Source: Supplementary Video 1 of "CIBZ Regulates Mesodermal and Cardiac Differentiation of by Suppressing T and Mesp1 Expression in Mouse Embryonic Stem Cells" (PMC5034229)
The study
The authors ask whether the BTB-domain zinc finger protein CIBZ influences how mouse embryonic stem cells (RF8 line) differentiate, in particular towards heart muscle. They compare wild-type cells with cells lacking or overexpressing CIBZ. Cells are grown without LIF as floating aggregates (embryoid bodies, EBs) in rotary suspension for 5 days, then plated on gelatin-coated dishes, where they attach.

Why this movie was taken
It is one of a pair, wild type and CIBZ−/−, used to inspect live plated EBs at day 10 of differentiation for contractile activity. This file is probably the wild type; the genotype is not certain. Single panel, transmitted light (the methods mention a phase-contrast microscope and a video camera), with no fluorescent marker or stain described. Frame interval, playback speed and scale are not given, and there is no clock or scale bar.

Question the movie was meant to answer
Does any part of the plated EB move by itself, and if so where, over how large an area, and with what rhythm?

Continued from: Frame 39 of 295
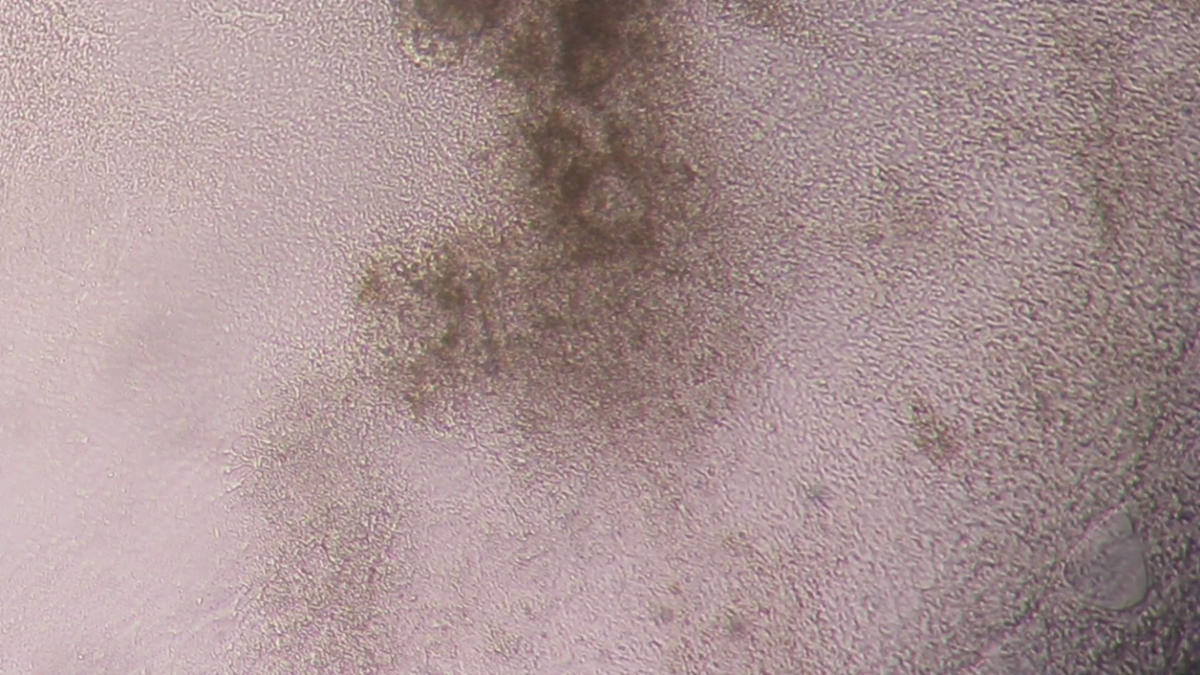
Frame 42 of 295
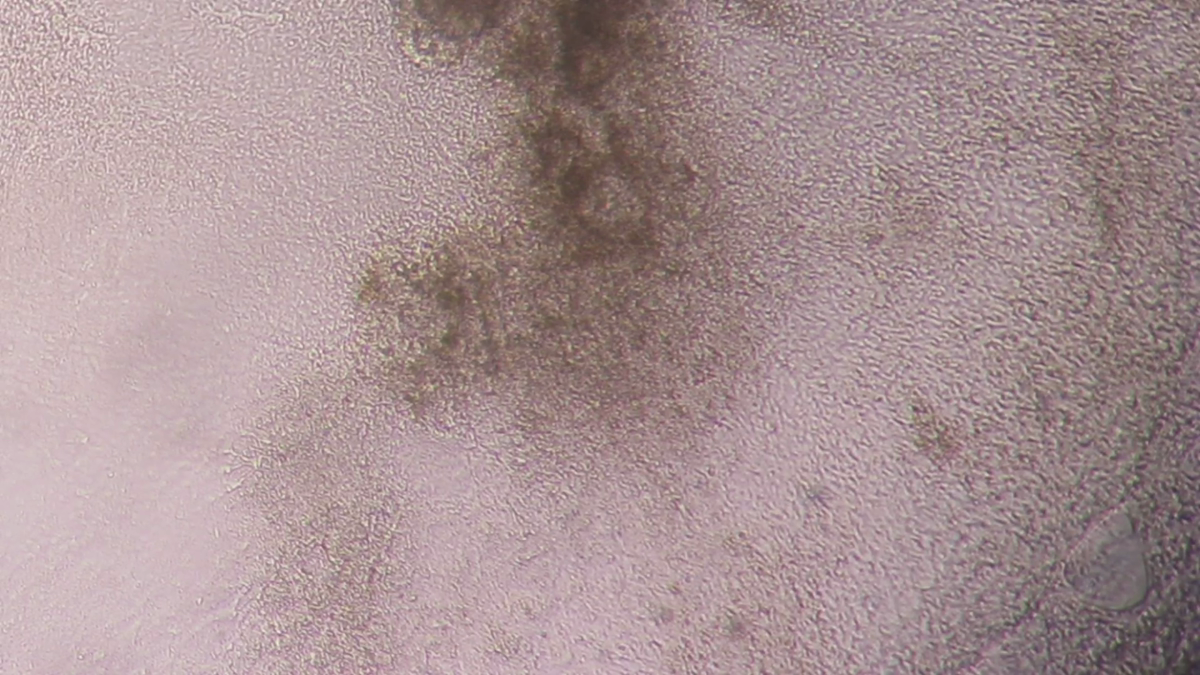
The contractile patch is still relaxed, and the margin of the outgrowth beside the thin, pale layer is quiet as well. There, below the side lobe, a small fan of fine, radiating lines keeps its shape and its spacing from the bright specks in the thin layer.

The fan is probably elongated cells or small folds drawn out where the dense sheet meets the thinner layer, although unstained light cannot tell these apart. It also held still when the slope twitched around frame 13, so it lies beyond the reach of the patch's pull: the tissue between them and its attachments to the dish take up the force. The fan therefore records steady tension at the margin and is a poor sensor of this beat. In the patch itself, the rest since the first twitch now spans more than twenty frames.

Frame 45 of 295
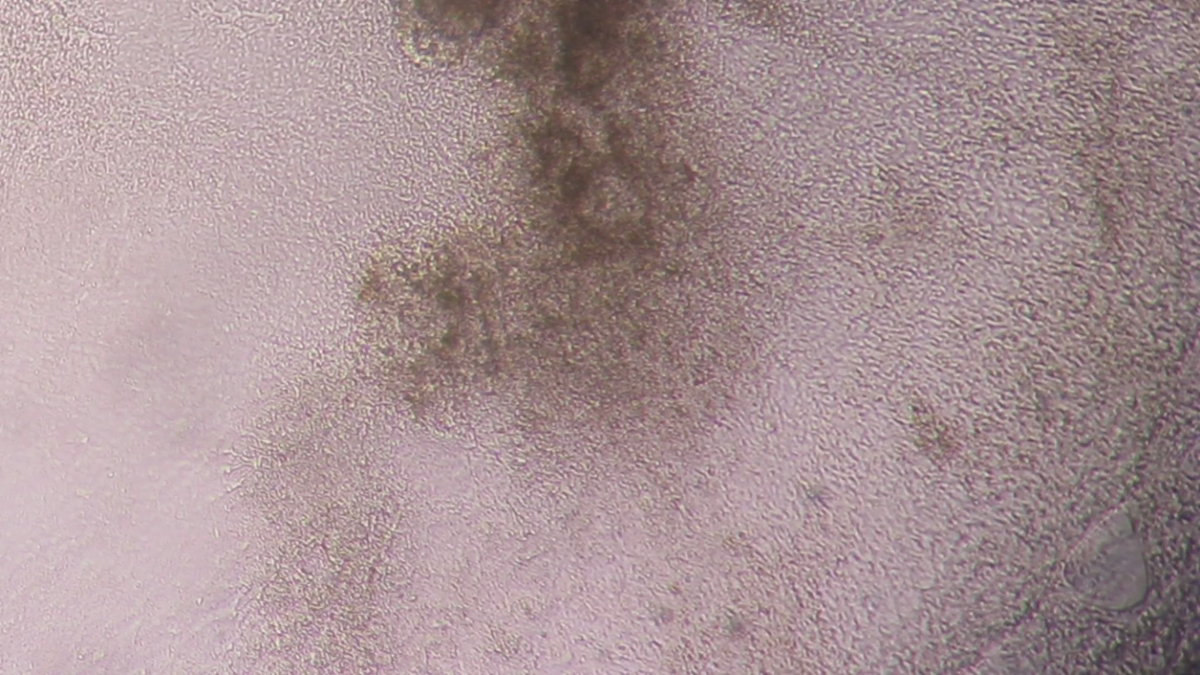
The patch on the slope fires again: a second beat starts at about frame 44, and it does not start everywhere at once. Cells at the slope's outer end, farther from the ridge, lead. By frame 45 they have made about two thirds of their inward movement, while cells nearer the ridge have made only about a fifth. The fan at the distant margin and the side lobe do not move.

Recurrence at the same site, after a fully relaxed pause of over twenty frames, is what self-paced cardiac tissue does. The head start of the outer cells suggests that they reach threshold first and excite the inner ones, probably through gap junctions. Mouse ES-derived cardiomyocytes do express the connexins needed for this (PMC4575154). A slower mechanical response of the thicker tissue near the ridge could also produce a delay, and only voltage or calcium imaging would separate the two.

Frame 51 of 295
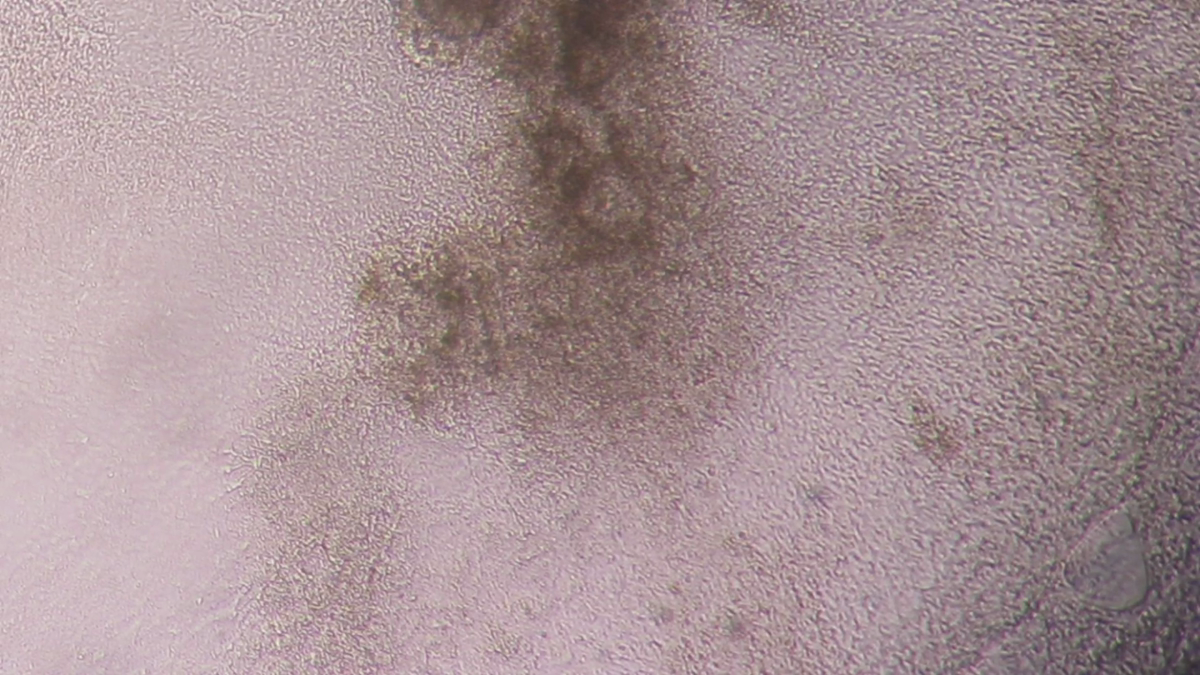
The patch completes the rise of its second beat and is about half relaxed by the end. The outer cells are fully shortened around frame 47 and the cells nearer the ridge a frame or so later. Movement converges on two neighbouring centres, one just below the ridge's lower edge and one farther out on the slope, and the dense border under the pale rounded area is pulled towards the inner one. The knot beside the pale area and the lobe's streaks stay almost still.

The peak falls about 35 frames after the first and is the same size, so the same cells probably contract to the same extent. Two centres acting in fixed order within one beat suggest two groups of cardiomyocytes that are coupled, not two independent pacemakers. A cardiac twitch is triggered and carried to completion once threshold is passed, so similar amplitude is expected when rest has been long enough for recovery.

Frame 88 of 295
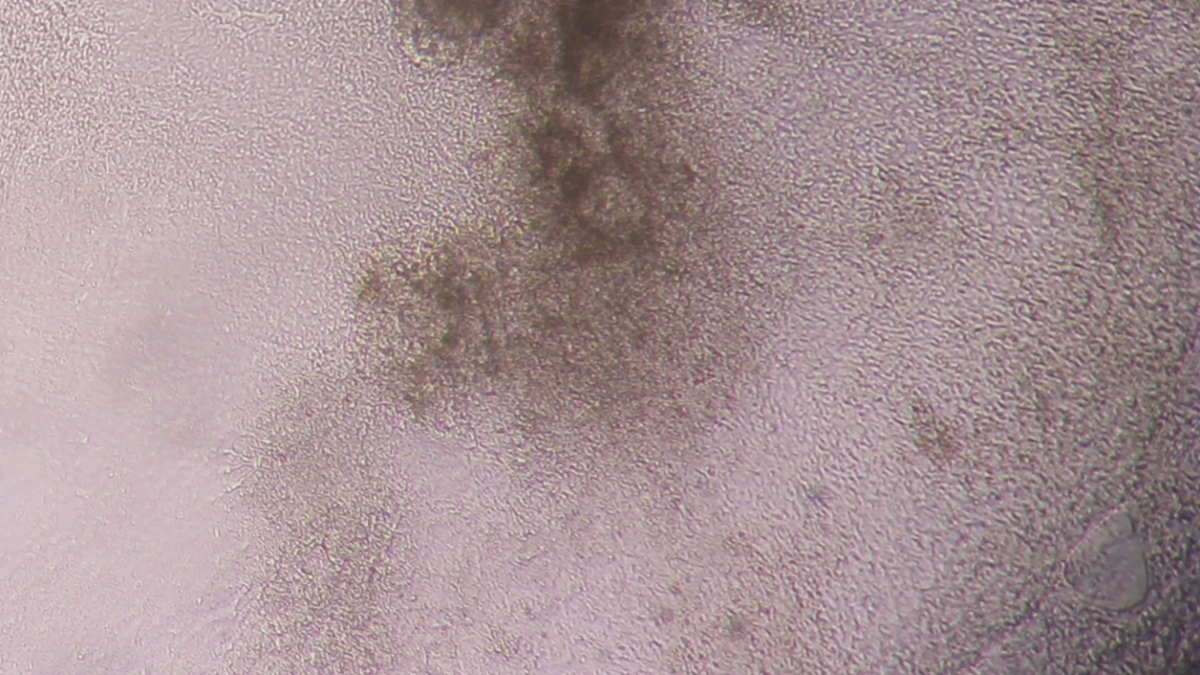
The patch finishes relaxing, rests, and beats a third time. The rapid recoil of the second beat is largely over by frame 54, with a weak tail; the cells then hold still until about frame 80. A new inward pull follows at the same two centres, peaks near frame 84 and is about two thirds relaxed by frame 88. The outer centre again leads the inner one by one to two frames.

Peaks near frames 13, 48 and 84 are 35 and 36 frames apart, so the tissue has a slow and so far quite regular rhythm. A fixed leading site and constant shape favour a single pacemaking group that drives coupled neighbours. Pacing may come from membrane currents, calcium-store cycling or both, and the movie cannot choose between them. Each beat is a brief event in a much longer rest. The dense clump, the lobe and the possible cyst take no part, so the contractile tissue is confined to the slope and the ridge border it tugs.

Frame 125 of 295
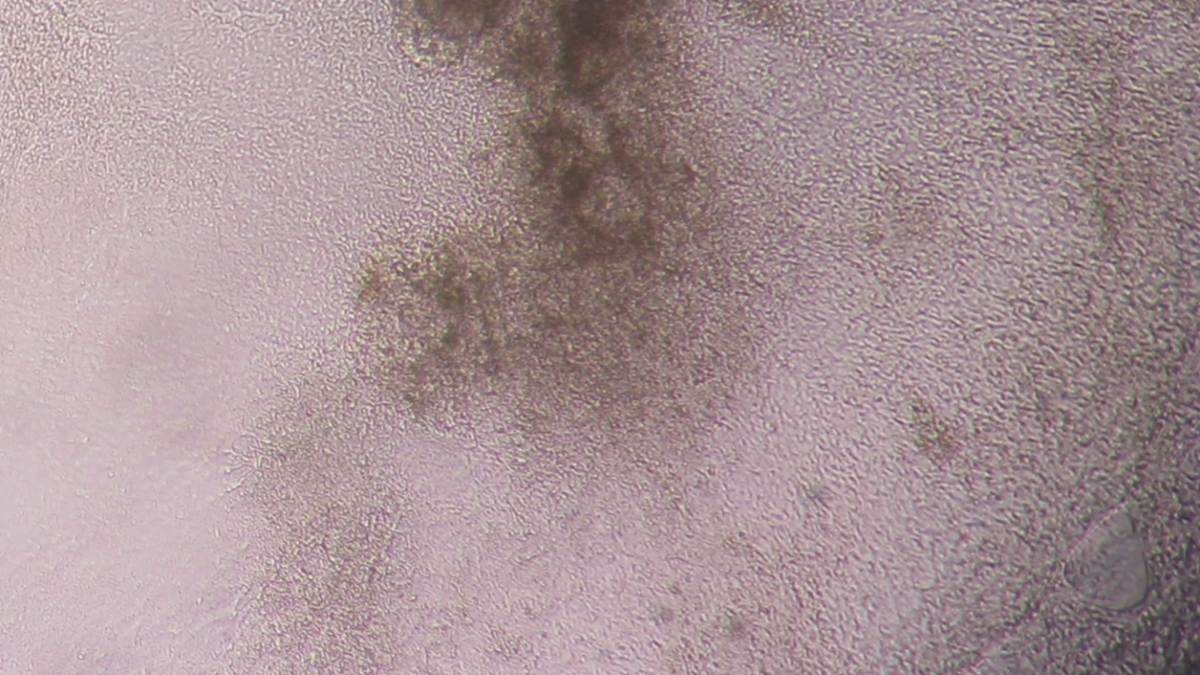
The patch keeps its rhythm and beats a fourth time. It has recoiled almost completely by about frame 91 and stays relaxed until frame 117. The slope's outer cells then pull inwards, followed a frame or two later by those nearer the ridge. Shortening peaks at about frame 121, 37 frames after the previous peak, and by frame 125 a little more than half of it has been released.

The thin, pale layer beside the side lobe does not join in: its diffuse shaded patch, nearby specks and the fan at its margin stay in place. That layer probably consists of other cell types or cells that are not electrically or mechanically engaged with the patch. Nearly equal intervals and beat sizes suggest that calcium stores and membrane channels recover fully between discharges. The working unit is thus a small, stable patch in an otherwise passive sheet, where other tissue moves only if it is close enough to be tugged.

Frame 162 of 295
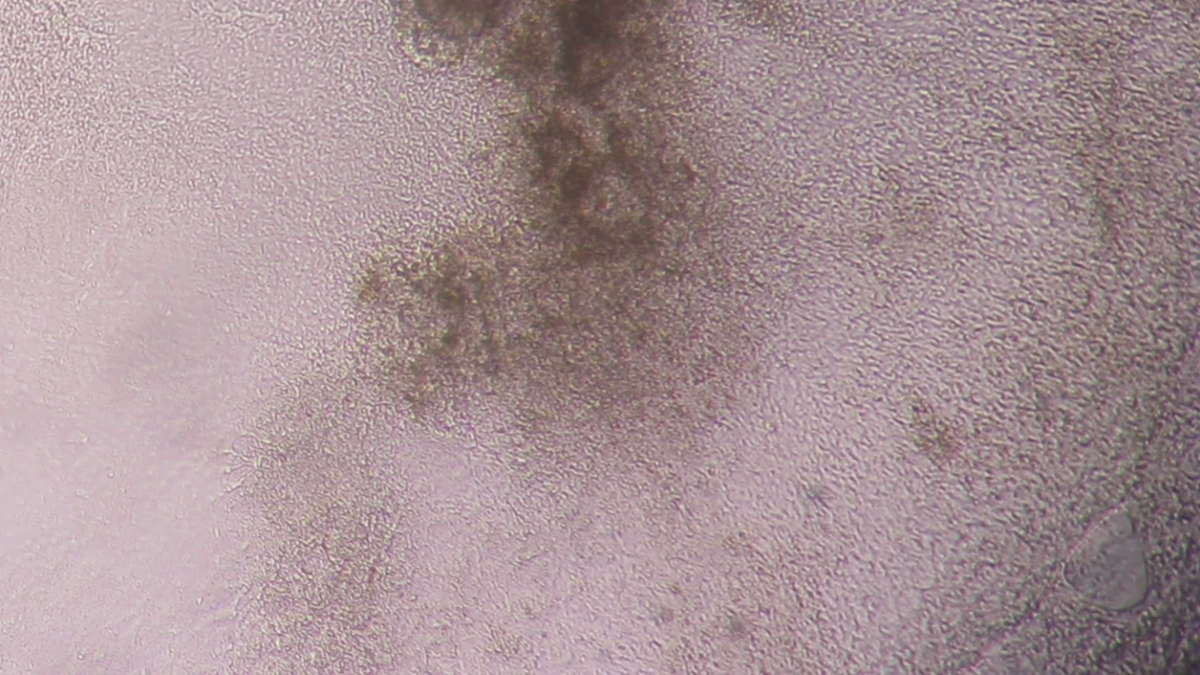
The patch relaxes, rests and beats a fifth time. Its cells are still from about frame 130 until frame 152, then converge on the same two centres, outer before inner. Peak shortening comes near frame 157, 36 frames after the fourth, and most of it has been released by frame 162. The dense lower border of the pale rounded area is pulled towards the slope and returns.

The knot deeper in the ridge changes in sharpness, but its changes do not keep time with the beat and it barely shifts, so it is probably passive and its look is governed by compression. Force generated in the slope reaches the adjoining ridge border and then fades in the thick core. Cells in that core may be non-muscle derivatives, or cardiomyocytes held too firmly to move visibly. Five similar cycles make spontaneous cardiac-type beating the only straightforward explanation for the slope's movement, even without a marker.

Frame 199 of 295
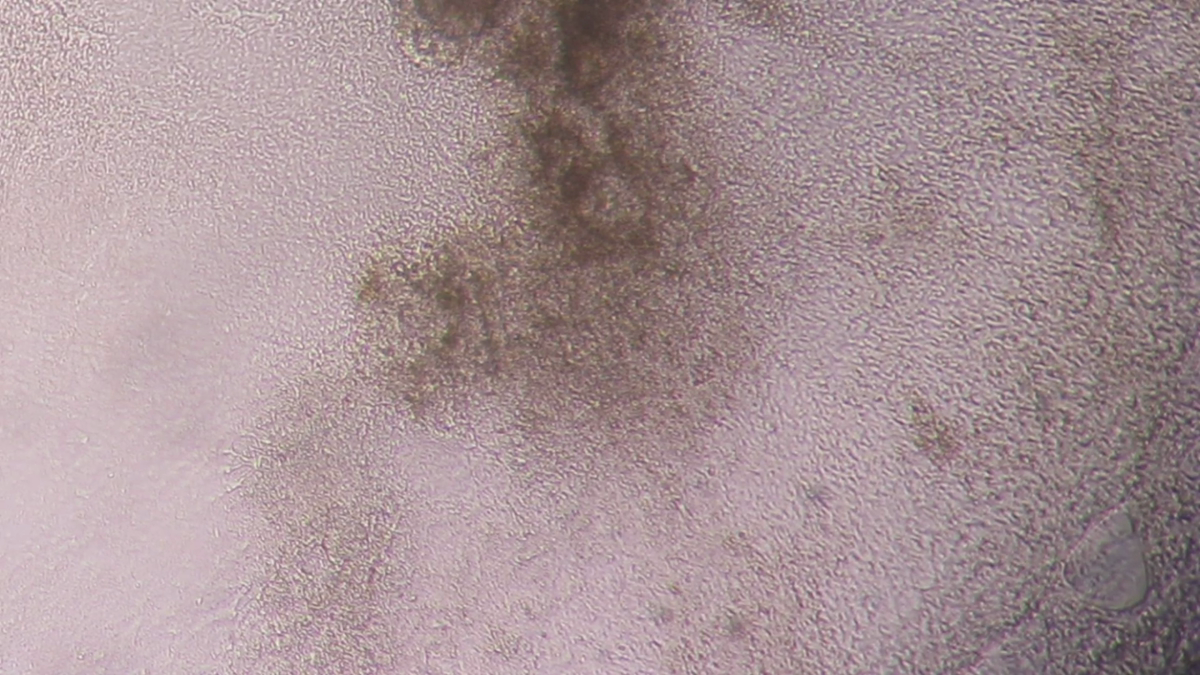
The patch takes its longest pause so far. After the small remainder of the fifth beat fades, its cells stay relaxed through about frame 197, and only then does a sixth beat begin. In frame 199 the slope's outer cells are already halfway through their inward movement, while those nearer the ridge have scarcely started. The thin layer, the fan and the knot show no comparable pull.

The outer cells start about 46 frames after their previous start, whereas earlier gaps were 35 to 37. The pacemaker therefore varies from cycle to cycle. In small groups of immature cells, a chance delay in store release or slower diastolic depolarisation can lengthen one interval; a discharge that failed to spread is another possibility, but no partial movement is seen during the pause. The unchanged leading site when beating resumes argues that the same pacemaking group is still in charge, and the contractile site has not moved.

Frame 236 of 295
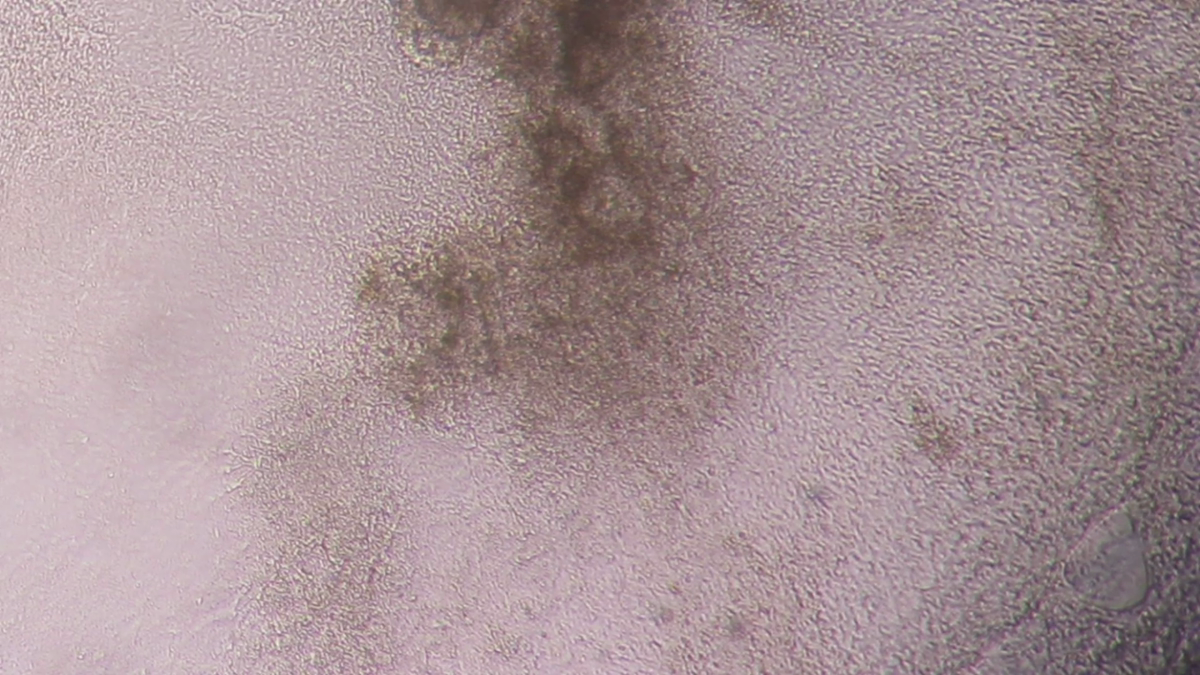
The patch completes a sixth beat and starts a seventh. Shortening peaks near frame 202, 45 frames after the previous peak, and is released by about frame 209. The cells then rest until frame 233. By frame 236 the slope's outer cells are again almost fully drawn in, while those nearer the ridge are about halfway. The knot beside the pale rounded area changes in sharpness without taking part.

The beat that followed the unusually long pause is no larger than the others. The contractile machinery probably already recovers fully within the usual interval, so extra rest adds little calcium to the stores or little length to the cells. The next beat arrives after the earlier, shorter interval, so the long pause was a single slow cycle and not the start of a steady slowing. The outer-to-inner order persists, as expected if excitation repeatedly enters the patch at its outer end.

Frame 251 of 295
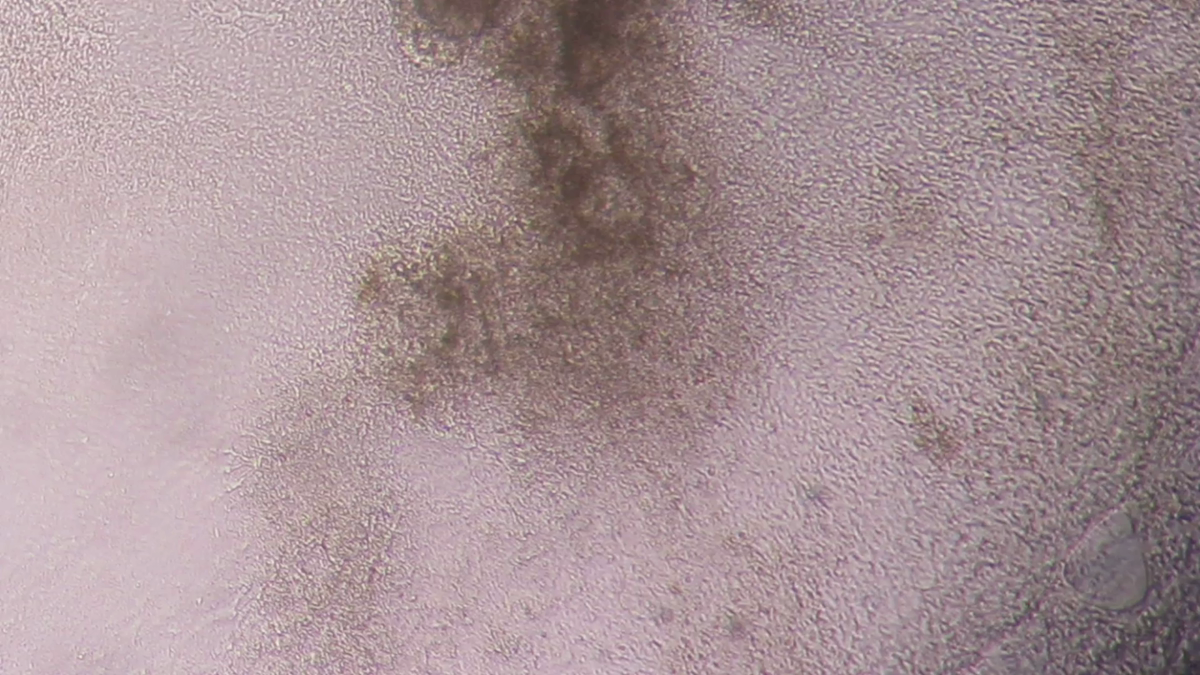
The patch peaks in its seventh beat and relaxes. On the broad slope below the ridge, cells nearer the ridge catch up with the outer ones and shortening is greatest near frame 238, 36 frames after the sixth peak. About half of it is gone by frame 240 or 241 and most by frame 244; at frame 251 the patch is back at rest. The changing sharpness of the slope's granular cells is thus real movement, although the slope's outer edge beyond the patch stays in place.

The fall takes longer than the rise, as in the earlier beats, consistent with relaxation limited by calcium clearance and passive recoil. The pull is convergent, so opposite sides move towards each other and the patch as a whole goes nowhere. This explains why the small speck beyond it, the dense clump and the possible cyst are undisturbed: opposing displacements cancel within the sheet.

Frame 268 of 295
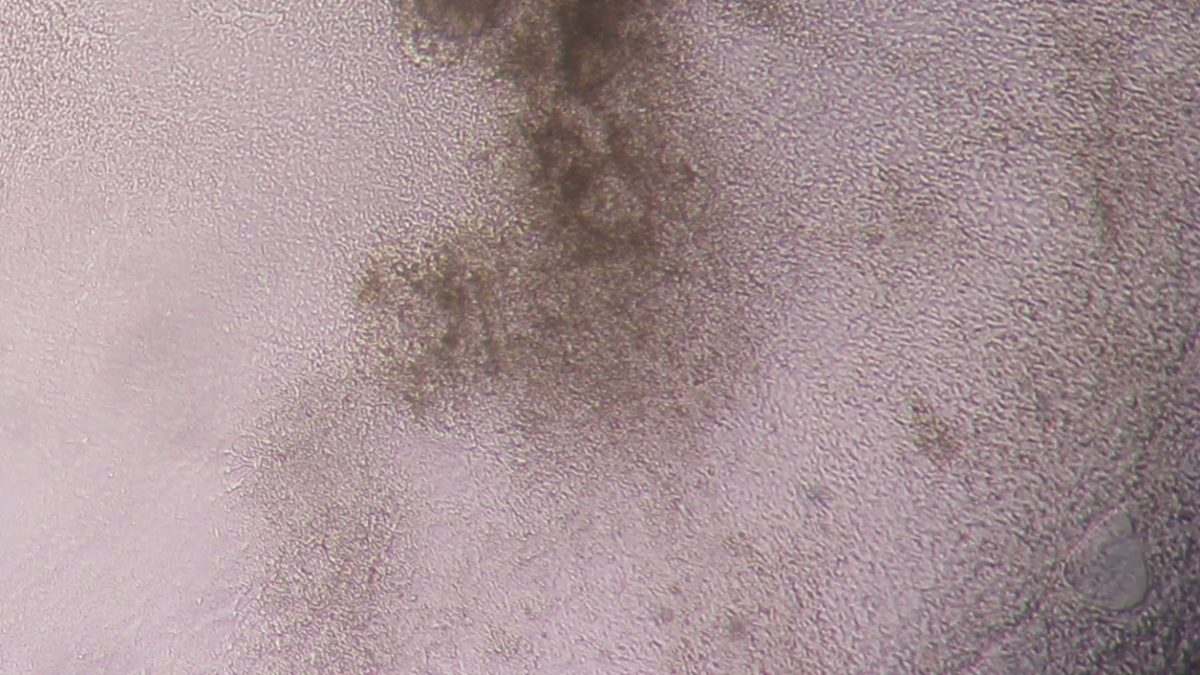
The patch rests, then fires an eighth beat earlier than expected. Its cells are relaxed until about frame 263, the outer end of the slope pulls in first, and the inner part follows by one to two frames. Shortening is maximal at frames 267 to 268, about 30 frames after the seventh peak. The dense knot in the ridge looks diffuse and then compact, but stays almost in place and does not follow this cycle.

This is the shortest gap so far, after one of 45 frames and several near 36. The pacemaker is spontaneous but variable, as might be expected of a small group of immature cells without nerves to steady it. Beat size does not fall after the shorter rest, so calcium stores and membrane channels have apparently recovered enough even at this interval. The same leading end and convergence centres again point to one coupled contractile patch.

